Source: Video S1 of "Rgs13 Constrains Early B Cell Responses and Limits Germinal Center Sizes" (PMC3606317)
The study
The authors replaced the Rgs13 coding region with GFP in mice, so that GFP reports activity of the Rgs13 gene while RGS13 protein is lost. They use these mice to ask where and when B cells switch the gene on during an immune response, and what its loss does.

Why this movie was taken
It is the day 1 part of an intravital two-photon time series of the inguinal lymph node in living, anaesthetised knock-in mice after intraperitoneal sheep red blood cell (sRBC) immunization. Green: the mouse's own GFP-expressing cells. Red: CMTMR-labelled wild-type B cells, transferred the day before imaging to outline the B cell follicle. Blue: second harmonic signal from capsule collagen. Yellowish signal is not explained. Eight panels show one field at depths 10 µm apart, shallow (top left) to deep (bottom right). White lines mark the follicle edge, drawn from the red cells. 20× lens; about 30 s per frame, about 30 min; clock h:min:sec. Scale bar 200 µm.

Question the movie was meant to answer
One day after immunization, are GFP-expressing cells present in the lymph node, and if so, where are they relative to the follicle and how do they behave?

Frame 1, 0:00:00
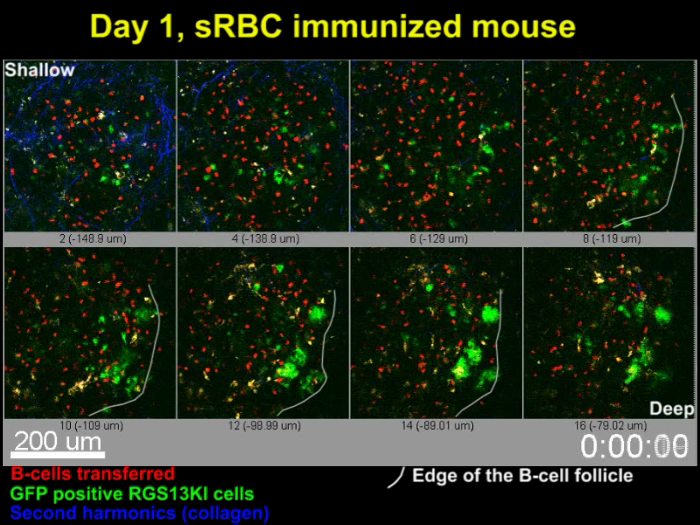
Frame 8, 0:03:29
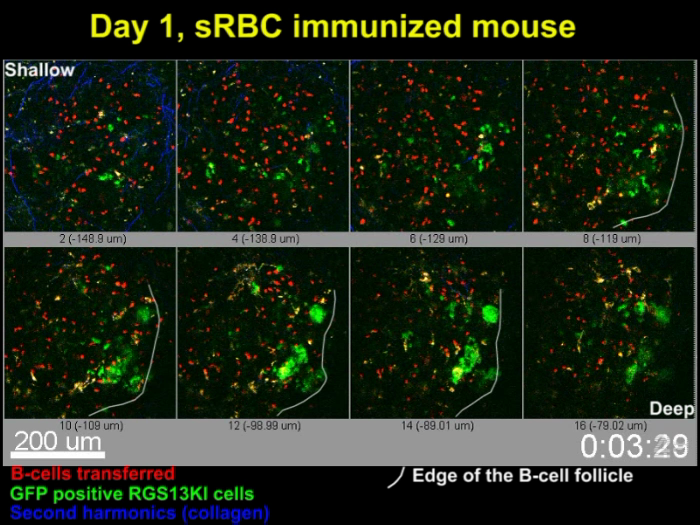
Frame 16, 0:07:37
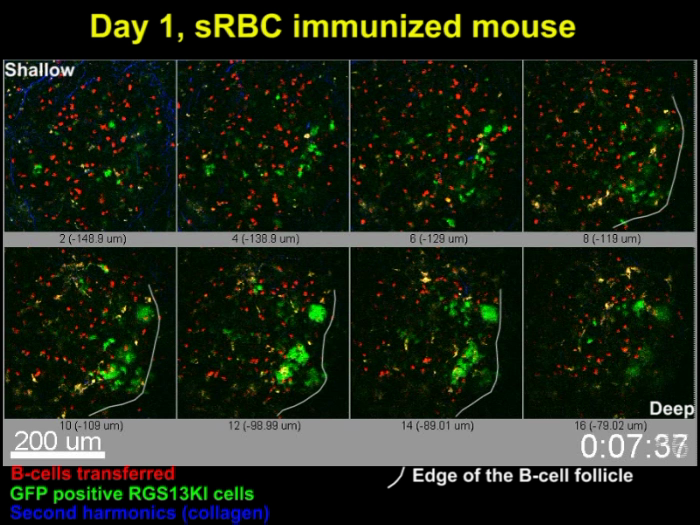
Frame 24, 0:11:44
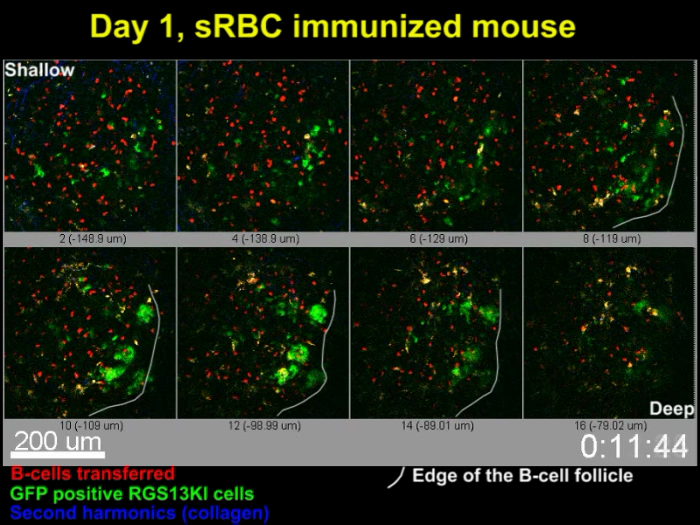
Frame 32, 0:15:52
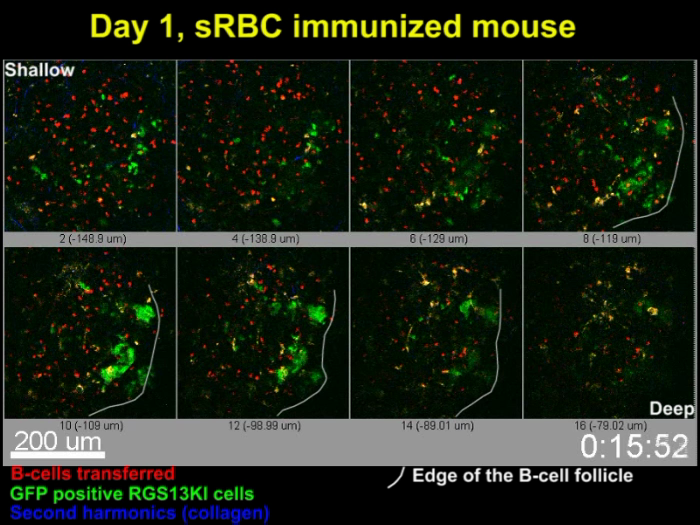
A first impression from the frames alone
Two GFP-positive groups in one follicle differ in how well transferred B cells penetrate them. Seen: transferred wild-type B cells rearrange all around the rounded group but are rarely inside it, and its outline stays compact throughout. The two-lobed group keeps changing shape and has transferred B cells in its gaps and core (about frames 22-34). Established: dense IgD-low B cell foci and germinal centres hold fewer naive B cells than the surrounding mantle, and mature germinal centres usually take several days to form. Inference: the groups may differ in maturity or adhesion, and the rounded one may be a germinal centre that predates the sRBC injection given one day earlier. If so, Rgs13-GFP here would partly report background responses.

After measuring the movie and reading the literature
One tight B cell cluster excludes neighbouring cells
One day after immunization, the middle of one small, solid ball of Rgs13-GFP cells in a mouse lymph node held no transferred B cells in any of 59 frames, while part of a looser, shape-changing group beside it held some; why they differ is untested, and an older germinal centre is unlikely.

What could not be tested comes first. No unimmunized movie and no germinal centre stain exist for this node, and there is one round and one lobed group from one animal. The test I ran for solid packing as the cause came out against it, or at best undecided.

The first reader saw a rounded GFP-positive ball that excluded transferred B cells and kept its shape, beside a two-lobed group that admitted them and changed shape. The tissue sinks by about 33 µm in half an hour, but both groups drift equally, so I followed them in their own plane.

The contrast survives in part. At mid-plane the round core has 0 red cells in 59 frames, against 12 expected; the upper lobe has 14 detections in 14 of 59 frames, against 17 expected. Over three planes the round group has 11 against about 36, so cells do enter its upper and lower parts. A simulated red cell in the bright core is found 59 times of 59. The round outline is stable (correlation 0.93 after 20 frames, 0.58 for the upper lobe). The upper lobe opens into a ring and breaks up at about frames 19-34.

Several results limit this. Of random discs in the follicle, 5.7% are also empty. The lobe's visits at mid-plane are six bouts, and 27 of its 41 red-channel spots are yellow. The lower lobe is contaminated. A third, dim group is equally empty. Fine texture does not differ from noise. The day 8 germinal centre shows only about a two-fold depletion once a green-subtraction bias is removed.

The cause is open. The round core is brighter and more uniform, which suggests packing. Yet in the upper lobe red cells are no rarer where GFP is bright (1.10, 0.84, 1.45, 1.55 per 1000 pixels, 18 detections), although blur weakens this test. Packing, adhesion, activation stage and chance remain possible.

An older germinal centre is unlikely. Peripheral node germinal centre B cells are near zero before immunization (Figure 5F). The paper states that few if any GFP cells were seen then, and that all mice imaged at day 1-2 had clusters. It is not excluded, since rare day 0 germinal-centre-phenotype spleen cells express GFP.

Figure 4A marks these clusters, but the paper does not compare their openness. The nearest paper opened, PMC6070335, reports early foci growing at different rates. What is left as new is one pair of clusters at day 1 differing in cohesion. More clusters, with GL7, Bcl6 and IgD staining, would decide.

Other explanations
1. Germinal centre older than the injection. For: 70% of the rare day 0 GL7+CD38- spleen B cells express GFP (Figure 2A), and a mature germinal centre also holds fewer transferred cells. Against: peripheral node GC B cells are close to zero at day 0 (Figure 5F); few if any GFP+ cells in unimmunized nodes (data not shown) and clusters in all day 1-2 mice; a solid 35-40 µm ball at the T-B border, unlike the broad day 8 haze. About 0.05. Staining and an unimmunized movie cannot be had here.

2. Difference in adhesion or activation stage beyond packing. For: large difference in shape stability; packing test negative. Against: no marker, one group of each kind. About 0.25.

3. Chance: naive cells happened not to cross in 30 min. For: 5.7% of random discs are empty; 5 against 15 bouts over three non-independent planes. About 0.15 for the exclusion, not for the shape difference.

4. Detection artefact from green glare, depth or drift. Against: 59/59 injected cells recovered, same depth and drift. About 0.03.

5. One large non-B cell or debris. Against: scalloped, cell-sized lumps at frames 19-34. About 0.03.

These overlap (2, 3 and packing are all compatible with induced clusters), so they do not sum to one.

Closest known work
Nearest opened: PMC6070335 (passages read): inguinal node imaging of GC initiation. Paracortical responders at 48-72 h, small primary foci at 72-96 h, foci and GCs in adjacent follicles expanding at very different rates. Same: variation between early foci. Different: transferred transgenic cells, later times; no naive cell exclusion in the passages read.
PMC3606317 (opened, source): same clusters, no comparison between them.
PMC5429091 (passages): peri-follicular GC precursors at days 2-3 in fixed sections; no movement or exclusion in the passages read.
PMC13720956 (abstract only): germinal centres as confined clusters of motile cells; later stage.
Work on open germinal centres visited by naive B cells is general knowledge here; the searches did not return it.
Left as new: in one follicle at day 1, one solid group empty of transferred cells at mid-plane beside one open group (n = 1 each).

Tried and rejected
First registration included the drawn follicle lines and underestimated drift; redone in a check. Counting all red-channel peaks inflated the lobed group (88 core hits) through static yellow cells; masking static signal lost much lobed area, so a colour test was used. An apparent round-group entry rate equal to the shell at -10 µm (2.20 vs 2.29) was mostly yellow (13 yellow, 7 red). My first report stated a five-fold depletion in the day 8 germinal centre (0.75-0.79 vs 4.3); that came partly from subtracting green. Without subtraction it is about two-fold (2.8 and 2.7 vs 5.4 and 5.5, injected recovery 0.94 and 0.94), and no lower than about the rest of the follicle's outer quartile (2.76-3.89). So day 8 is a weak control. My first report also took packing as the explanation; the local brightness test did not support it. Day 2 white-pixel density was rejected.

